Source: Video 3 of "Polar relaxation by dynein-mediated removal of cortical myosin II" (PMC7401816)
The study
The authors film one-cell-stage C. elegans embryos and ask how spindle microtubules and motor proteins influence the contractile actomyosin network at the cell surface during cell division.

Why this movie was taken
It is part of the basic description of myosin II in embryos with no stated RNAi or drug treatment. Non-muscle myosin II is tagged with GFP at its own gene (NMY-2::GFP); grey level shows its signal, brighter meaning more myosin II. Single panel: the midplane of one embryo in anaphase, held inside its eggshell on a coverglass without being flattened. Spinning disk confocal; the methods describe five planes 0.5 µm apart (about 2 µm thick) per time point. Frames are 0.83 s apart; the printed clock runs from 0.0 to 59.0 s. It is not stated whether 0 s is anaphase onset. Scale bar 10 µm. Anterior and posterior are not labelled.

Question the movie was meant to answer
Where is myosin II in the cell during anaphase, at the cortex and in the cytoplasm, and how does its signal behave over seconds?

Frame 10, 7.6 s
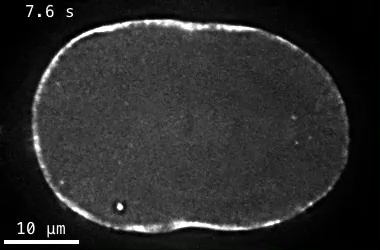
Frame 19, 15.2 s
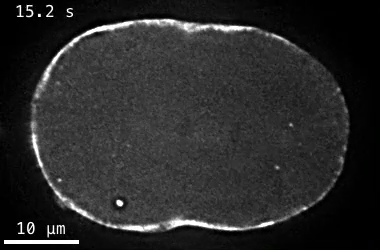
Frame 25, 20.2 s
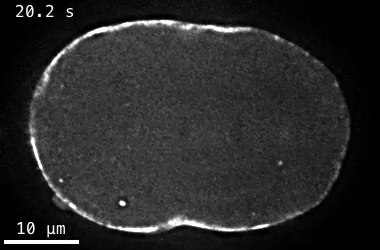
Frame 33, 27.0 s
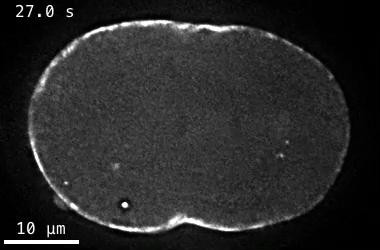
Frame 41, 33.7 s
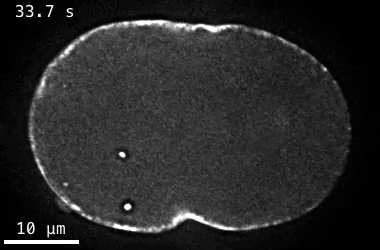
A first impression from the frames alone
Conspicuous inward-moving myosin clusters change sides: posterior early, anterior late. Seen: the clear moving clusters lie in the posterior from about 1 to 30 s. None is evident there afterward, although the probable centrosome keeps rocking. The clearest anterior run starts only at about 44 s. Inference: posterior clusters may end because the posterior cortex runs out of myosin to shed, while the richer anterior cortex becomes detachable only once it thins and beads. A change in where dynein pulls is the alternative. Established: posterior cortical pulling is stronger in this embryo. A timed switch between sides would link cortex strength to detachment.

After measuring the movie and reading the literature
Myosin clusters: posterior earlier, anterior later
In one dividing worm embryo all five clear myosin clusters at the back appeared in the first 22 seconds while the longest inward run at the front came later, but this is a loose bias from few events rather than a switch, and the source paper already plots these tracks and describes a back-then-front order at the cell surface.

The test that would settle this, a count of inward events per side through the whole embryo volume, cannot be run on these single-plane movies. What follows concerns one embryo, with weak support from a second.

In the dividing worm zygote, dynein carries clusters of myosin II from the cortex along astral microtubules toward the spindle poles. In this movie 5 of 5 clear posterior clusters begin by 21.9 s and the last ends at 34.6 s; one marginal track follows (16, 31). Dim synthetic clusters placed in the late posterior were recovered 107 times in 108, so the gap is real in this slice (31). The best anterior run spans 45.5-58.2 s and moves 4.4 um inward (31). But only 1 of the 5 posterior clusters makes a long inward run, a bright anterior cluster appears at 25-27 s, and other anterior spots are present from the start. Onset order gives p=0.018 with a strict list and p=0.11 with a liberal one (39). It is a bias, not a change of sides.

Video 2 leans the same way: posterior clusters at 45 and 58 s after anaphase onset, 11 anterior ones from 105 s (25). Yet posterior clusters recur at 152 and 221 s, and counting both weakens the order to about p=0.08. Video 8 has anterior clusters early and does not repeat it (25). The dhc-1(RNAi) frames viewed show no conspicuous clusters (37).

The likeliest cause, inferred and not tested here, is known geometry. The paper says asters reach the posterior cortex first (13), measures more microtubules near it (24), and reports myosin decline posteriorly at about 40 s and anteriorly at about 100 s; spd-1(RNAi) brings the poles closer and advances the anterior drop to 60 s (23, 32). Chance sampling remains a serious rival.

The reader's mechanism fares worse. Posterior cortical myosin falls from 1.24 to 1.03 of cytoplasm as posterior clusters end (16), but removal itself would do that, and late posterior events in Video 2 and Fig. 1E argue against exhaustion (17, 25). The anterior pole does not thin steadily: 1.51, 1.77, 1.58, 1.77 (16). Dimming beside one anterior run keeps the idea alive there (31).

Little is new. Fig. 1A and 1B plot these tracks by time, and Fig. 1E overlays 22 embryos with both sides active over 200 s (14, 17, 18). Membrane invaginations linked a weak cortex to more pulling events in 2010 (33). Left over is an explicit count by side against time, with local cortical myosin: a modest follow-up.

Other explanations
1. Chance sampling by the thin slice: about 30% as the sole cause. FOR: few runs; p=0.11 (liberal) and about 0.08 in V2 with all posterior events; a bright cluster appears in mid-cytoplasm at f33 [10]; authors lose tracks to focal drift [13] and note stochastic detection (Fig. S3E) [19]; V8 does not repeat it. AGAINST: same tendency in V2; strict p=0.018 [39].
2. Posterior cortex runs out of detachable myosin: about 10% as a needed contributor. FOR: polar posterior rim/cytoplasm falls from 1.24 (f11-16) to 1.03 (f36) and 0.89 (f71) [16] as posterior clusters end. AGAINST: V2 posterior events at 152 and 221 s [25]; late (orange and salmon) posterior tracks in Fig. 1E [17]. Removal itself depletes the cortex, so cause and effect are not separable.
3. Anterior cortex detaches only once thinned and beaded: about 5%. FOR: the upper patch nearest the best run dimmed from 4.2 (f31) to 3.45 (f46) before it, while the neighbouring patch stayed at 4.4-4.6 [31]. AGAINST: anterior polar rim/cytoplasm 1.51 (f1), 1.77 (f26), 1.58 (f46), 1.49 (f51), 1.77 (f61), no steady thinning [16]; the 25-27 s cluster precedes the beading; dimming continues to 2.98 (f61) after the run begins [31].
4. Compression, bleaching or detection artefact: under 5% for the posterior gap (injection test); the early anterior count is less secure.

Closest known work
Nearest: PMC7401816 (source, opened). Same embryo and tracks plotted by time; the posterior-then-anterior order stated for aster contact, cortical myosin and flow. Left over: an explicit count of particle events by side against time, which V3 is too small to supply.
PMC2924899 (2010, opened): dynein-type membrane invaginations in anaphase, posterior-enriched, far more frequent with less myosin (posterior 3.4 per untreated embryo, 42 in nmy-2(RNAi)), equalised by par-2 or par-3 depletion; Fig. 2A plots events of both sides against time (caption read, figure not viewed). It already links cortex strength to pulling events. Differs: membrane marker, no stated switch of sides in passages read.
PMC9799973 (2022, opened): ECT-2 leaves the posterior cortex in anaphase, independent of DHC-1; an alternative reason for falling posterior myosin.

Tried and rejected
A strict change of sides: rejected (overlap at 25-35 s; late posterior events in V2 and Fig. 1E). Raw anterior low-threshold counts: not used (9-19 per frame, falling not rising over time, which does not support 'anterior late', but contaminated by rim and noise peaks) [16]. Inverted-image false-positive control: uninformative, about 62 spots per frame from the inverted rim [16]. Tracks running along cortex or furrow in V2 and V8 discarded by eye. Detection failure in late posterior frames: rejected by injection [31]. Aligning V3 to anaphase onset: only from furrow appearance, so not used numerically. Track positions were not corrected for movement of the rocking aster, which the authors' scoring does.

